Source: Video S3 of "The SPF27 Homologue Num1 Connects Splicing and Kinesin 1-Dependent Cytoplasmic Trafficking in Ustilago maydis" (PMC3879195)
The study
The authors delete num1, which encodes a protein related to the splicing factor SPF27, and examine what this does to hyphal growth, splicing and the distribution of labelled components inside the hyphae.

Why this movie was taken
It is the control, with num1 intact, for a companion movie of the num1 deletion strain. Strain AB33 switches from yeast-like to filamentous growth when moved to nitrate medium, which turns on its bE1/bW2 genes. The RNA-binding protein Rrm4 is fused to eGFP (green) and expressed from its native promoter. One hypha is shown in a single fluorescence panel, 16 h after induction in nitrate minimal medium. Neither the caption nor a label says which end is the growing tip. Widefield microscope; 500 ms exposures about every 0.96 s, for about 19 s in total. The printed clock reads h:min:s.ms; some file frames are repeats. Scale bar 10 µm.

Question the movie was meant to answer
How is the Rrm4-eGFP signal distributed along a control hypha, and does its position change over time, and if so how?

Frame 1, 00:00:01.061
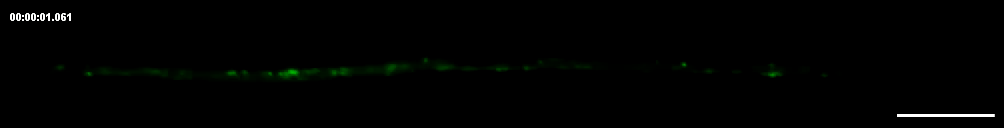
This hypha is a filament of *U. maydis* that AB33 forms once nitrate switches on bE1/bW2. A filament this long cannot rely on diffusion alone to supply its growing end. Other work shows that Rrm4 binds mRNAs and rides on early endosomes, which kinesin-3 and dynein carry both ways along microtubules. Ribosomes and septin mRNAs travel with them, so translation can occur on the move and proteins are delivered along the hypha. Num1 resembles SPF27, a component of the Prp19 splicing complex. Here num1 is intact, so this hypha sets the baseline for asking whether its loss disturbs Rrm4's distribution or transport.

At this moment Rrm4-eGFP is spread along roughly 80 µm of hypha, as separate spots over a weak, uneven cytoplasmic haze. The spots are probably Rrm4 on endosomes, though no endosome marker confirms that, and the haze may combine unbound and out-of-focus protein. Rrm4 is not gathered at either visible end: its brightest, elongated patch lies well inside the filament, with scattered spots beyond it. That patch could be several carriers close together, or one moving during the 500 ms exposure, since a carrier at about 2 µm/s would smear over 1 µm. A single frame cannot separate moving from stationary Rrm4, nor identify the growing tip.

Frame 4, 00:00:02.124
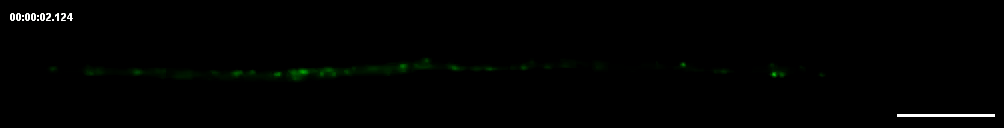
Over about one second, Rrm4 is rearranged along much of the hypha, too far and in too many places for diffusion of large carriers to explain easily, so motors are probably moving it. The bright internal patch from the first frame has resolved into a compact spot about 1 µm to one side, with dimmer Rrm4 behind it, and separate spots now lie on both flanks. This favours several carriers that had been close together and are now separating, though a smear from movement is not excluded. Spots have also appeared in previously weak stretches, while the elongated patch toward the sparser end has become two.

Not all of the Rrm4 moves: an isolated spot in that sparser half stays within about 0.1 µm, possibly a paused or untethered carrier. At 2 µm/s a carrier could pass its neighbours between exposures, so individual identities and directions, including whether transport runs both ways, remain uncertain. Rrm4 still does not collect at either visible end.

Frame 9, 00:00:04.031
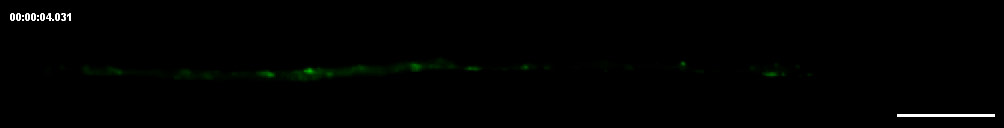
Rrm4 now appears to be carried both ways along the hypha, which the first two time points could not show. In the densely labelled half, a bright spot advances about 0.7 µm toward the sparser half and then nearly stops, while its neighbour moves about 1 µm the opposite way, mostly in the last second, and stretches along the hypha. Further toward the sparser half, another spot moves nearly 2 µm away from the dense region, while the outermost spot at the sparse end moves about 1.2 µm inward. Drift of the whole hypha cannot produce opposed shifts. Kinesin-3 and dynein working on a shared carrier population probably could, though one-second gaps leave each match tentative.

The isolated spot is still in place, as is another nearer mid-hypha, so some carriers are probably paused or detached from motors. Individual Rrm4 spots move, yet the overall distribution is nearly unchanged and neither visible end gains Rrm4, as expected if traffic in the two directions roughly balances.

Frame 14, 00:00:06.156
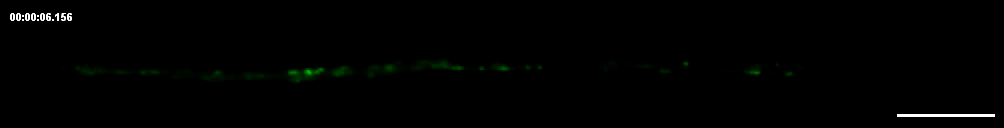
Rrm4 is now carried in sustained, directed runs, which strengthens the case for motor transport. In the sparser half, a faint spot advances about 1.8 and then 1.7 µm toward that half's end, near 1.7 µm/s. That is close to the roughly 1.8 µm/s implied for motor-based transport in fungi (PMC4895713), and diffusion would not keep so even a pace. Nearby, a brighter spot moves inward, about 0.9 µm and then 0.7 µm, so traffic again runs both ways and carriers differ in speed.

In the dense half, Rrm4 approaches the nearly stationary bright spot by about 1.2–1.3 µm per interval. Rrm4 gathers here: the share of total signal lying in about 6.5 µm of hypha around that spot rises from about 27% to 34%. If the approaching spot is the one that earlier moved away, it has reversed, but its dimming midway leaves the match uncertain. Other work suggests two ways to turn: dynein can take over from kinesin-3, or a carrier can hop between oppositely oriented microtubules with kinesin-3 still driving it (PMC4148197). Several spots now lie side by side, supporting the idea of clustered carriers. The isolated spot still barely moves, and neither end accumulates Rrm4.

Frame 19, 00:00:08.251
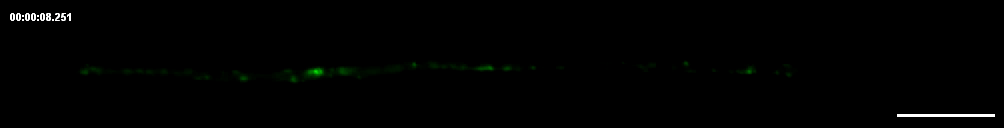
Rrm4 carriers are converging in the dense half, the reverse of the early separation there. The bright spot moves about 0.8 µm toward the sparser half in the first second, then stops. Rrm4 behind it probably follows by about 1 µm and then 0.6 µm, forming one brighter, elongated patch. Because the brightening coincides with this convergence, bunching of existing carriers explains it more simply than new Rrm4 synthesis, although fusion or a shift in focus is possible. A dimmer spot beside them hardly moves in the second interval, so neighbouring carriers behave independently.

Near mid-hypha, a small spot barely moves and then appears about 1.8 µm farther toward the sparser end, consistent with a paused carrier re-engaging a motor. A neighbouring patch probably shifts the opposite way, by nearly 1 µm per interval. The isolated spot remains fixed, and Rrm4 still does not build up at either end, so clustering within the hypha is transient rather than a terminal accumulation.

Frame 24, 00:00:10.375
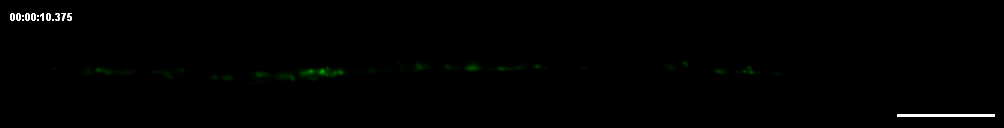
Rrm4 carriers in the dense half are separating again, which fits transient bunching better than stable fusion. The bright spot holds its place for the first second, then gives way to two dimmer spots about 1.2 µm apart. The peak loses more than the overall fading of the hypha accounts for, so bleaching alone cannot explain it. A third spot, nearly 2 µm farther toward the sparser half, was already there at the start of this interval and moves only about 0.3 µm, so it is a neighbour and not a product of the split. The share of Rrm4 in this stretch of hypha has not fallen, so the carriers have spread out locally without leaving yet.

Directed runs continue both ways. Near mid-hypha, one small spot moves about 1 and then 1.3 µm toward the sparser end, and another beyond it probably keeps a similar pace. The outermost spot at that end pauses before moving about 1.2 µm inward. The isolated spot remains fixed.

At the dense end, faint Rrm4 probably advances outward by about 1.4 µm in the last interval, beyond the edge of the dense signal. It reaches a stretch where a spot already lay during the first two seconds, so carriers revisit this part of the hypha, and the edge of the dense signal is not the hyphal end.

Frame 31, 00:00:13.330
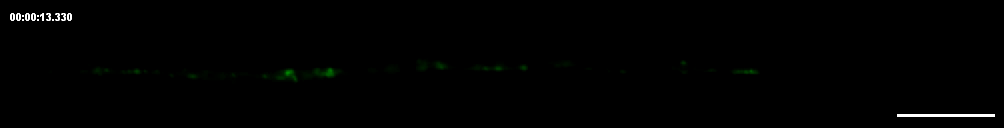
Rrm4 carriers in the dense half keep separating, showing that the dispersal is directed. The two spots about 1.2 µm apart are now roughly 4 µm apart. One does most of the travelling, away from the sparser half, and speeds up from about 0.3 to about 1 µm per interval, while its partner creeps the other way by just under 1 µm in total, probably merging with the resident spot beside it. The faster carrier stretches along the hypha in mid-run, then looks compact again, and it passes nearly stationary Rrm4 near one side of the hypha. Motors are therefore probably moving individual carriers, perhaps on separate microtubule tracks, rather than cytoplasm flowing as a whole.

Beyond mid-hypha, a faint spot probably continues its run toward the sparser end at about 1.2–1.6 µm/s, while the isolated spot stays fixed. Outermost Rrm4 at that end appears to draw inward. At the dense end, the faint signal goes on outward by about 0.7 and then 0.6 µm, slowing, and only then lies about 0.9 µm farther in. That could be a turn near the end of a microtubule or a different carrier, because the signal is very weak. Rrm4 still accumulates at neither limit of the signal.

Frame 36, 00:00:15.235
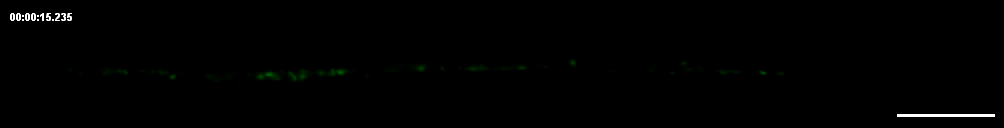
Rrm4 in the dense half now leaves the former cluster: the share of the hypha's signal within about 6.5 µm of it falls from about 38% to 30%, a loss that bleaching of the whole hypha would not produce. The spot leaving the sparser half speeds up from about 0.7 to 1.2 µm per interval. Its partner moves only about 0.3 µm, and its patch then shows two peaks about 0.8 µm apart, so one carrier may have moved the other way, but this is uncertain. Between them, an oblique streak of Rrm4 near one side of the hypha stays fixed, again arguing against bulk cytoplasmic flow.

Nearer the dense end, one spot runs outward at about 1 µm/s while another probably comes inward at a similar pace, so two-way traffic shares the same short stretch.

At the sparser end, an elongated patch resolves into several spots. The outermost Rrm4 moves outward by about 1.2 µm per interval, passing the limit at the start of this interval but not the farthest reached early in the movie, so the recent inward shift did not last; a reversal or a different carrier could explain this. Another spot beyond mid-hypha moves slightly, then nearly stops, and the isolated spot remains fixed. Neither signal limit gains a lasting accumulation.

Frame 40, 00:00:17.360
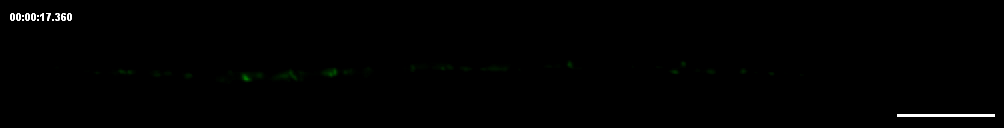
Rrm4 carriers are still leaving the former cluster in the dense half, and the faster one holds its direction. The spot heading away from the sparser half covers about 1.5 and then 1 µm, although a close neighbour probably merged into its signal during the first second, so bunching, with or without fusion, may account for its brightness. Its former partner no longer advances; it stalls or creeps back by under 1 µm, while the streak between them stays roughly in place but broadens.

Near the dense end, two spots run inward, one by about 0.4 and then 1.2 µm, and the outermost clear signal retreats with them, by about 1.5 and 1.3 µm. At the sparser end, the outermost Rrm4 instead continues outward by about 0.7 and then 1.4 µm. Both limits therefore appear to be set by carriers passing in and out, rather than by trapping, although fading also hides the weakest signal. The isolated spot shifts by about 0.1 µm or less. With num1 intact, Rrm4 keeps a dispersed pattern, probably maintained by continuing two-way motor transport.

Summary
In this num1-intact hypha, Rrm4-eGFP behaves like cargo on a two-way transport system. Other work places Rrm4 and its mRNAs on early endosomes driven by kinesin-3 and dynein along microtubules (PMC4148197); this movie labels only Rrm4, so the carriers and motors are inferred. At 1.061 s, Rrm4 forms spots over a weak haze along about 80 µm. By 4.031 s, spots had moved in opposite directions, which drift or one-way flow cannot explain. A sustained run near 1.7 µm/s by 6.156 s fits motor transport. In the dense half, carriers gathered from about 5 s into a bright patch at 8.251 s, began separating by 10.375 s and were about 4 µm apart at 13.330 s. One then kept moving away from the sparser half through 17.360 s. An isolated spot in the sparser half barely moved throughout, and an oblique streak in the dense half stayed put once it appeared. The outermost signal shifted in and out, and Rrm4 built up lastingly at neither limit. Overall signal fell to under a third, probably through bleaching, while its split between the two halves hardly changed.

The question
Rrm4-eGFP is distributed as separate spots along the hypha, with about 71–78% of the signal in one half throughout and no lasting accumulation at either signal limit. Its position changes: many spots run both ways, commonly about 1–1.8 µm per interval, while others pause or stay fixed. The movie answers these points clearly: 1.061 s shows the distribution, 1.061–4.031 s opposed movement, 4.031–6.156 s a sustained run, and 5–17.360 s gathering followed by dispersal. It answers direction only partly, because the tip is unidentified and one-second gaps make individual tracks and reversals tentative. Opposed runs also do not say which motor acts, because mid-hypha microtubules point both ways and kinesin-3 alone could carry cargo in either direction (PMC5832149). In the companion num1-deletion hypha, most bright Rrm4 stays in place from one exposure to the next, unlike here, but one hypha of each kind cannot show what num1 contributes; that needs measurements from many.

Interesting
1. One Rrm4 spot stays within about 0.3 µm for the whole movie while others travel nearby, and the oblique streak in the dense half is similarly fixed from about 5–6 s on. Each could be a tethered carrier, an endosome without active motors or an Rrm4 aggregate. Their immobility is clear, its cause unknown. Longer imaging with endosome and vacuole markers, and photobleaching to test exchange, would separate these.

2. Carriers bunch near 8 s and then disperse in the dense half. About 6.5 µm of hypha there holds about 27% of the signal at 4 s, 38% at 10–13 s and 28% at the end, so Rrm4 really enters and leaves. This could be chance crowding, a local obstacle or overlapping microtubule ends. I am fairly sure of the gathering, but not that the site is special. Kymographs from longer movies, with labelled microtubules and nuclei, would show whether bunching recurs there.

3. Rrm4 remains denser in one half despite two-way traffic. Carriers may pause or turn back more often there, or the sparser half may simply lie out of focus or contain less cytoplasm. Confidence is low. Z-stacks with a cytoplasmic reference and a tip marker would test this.

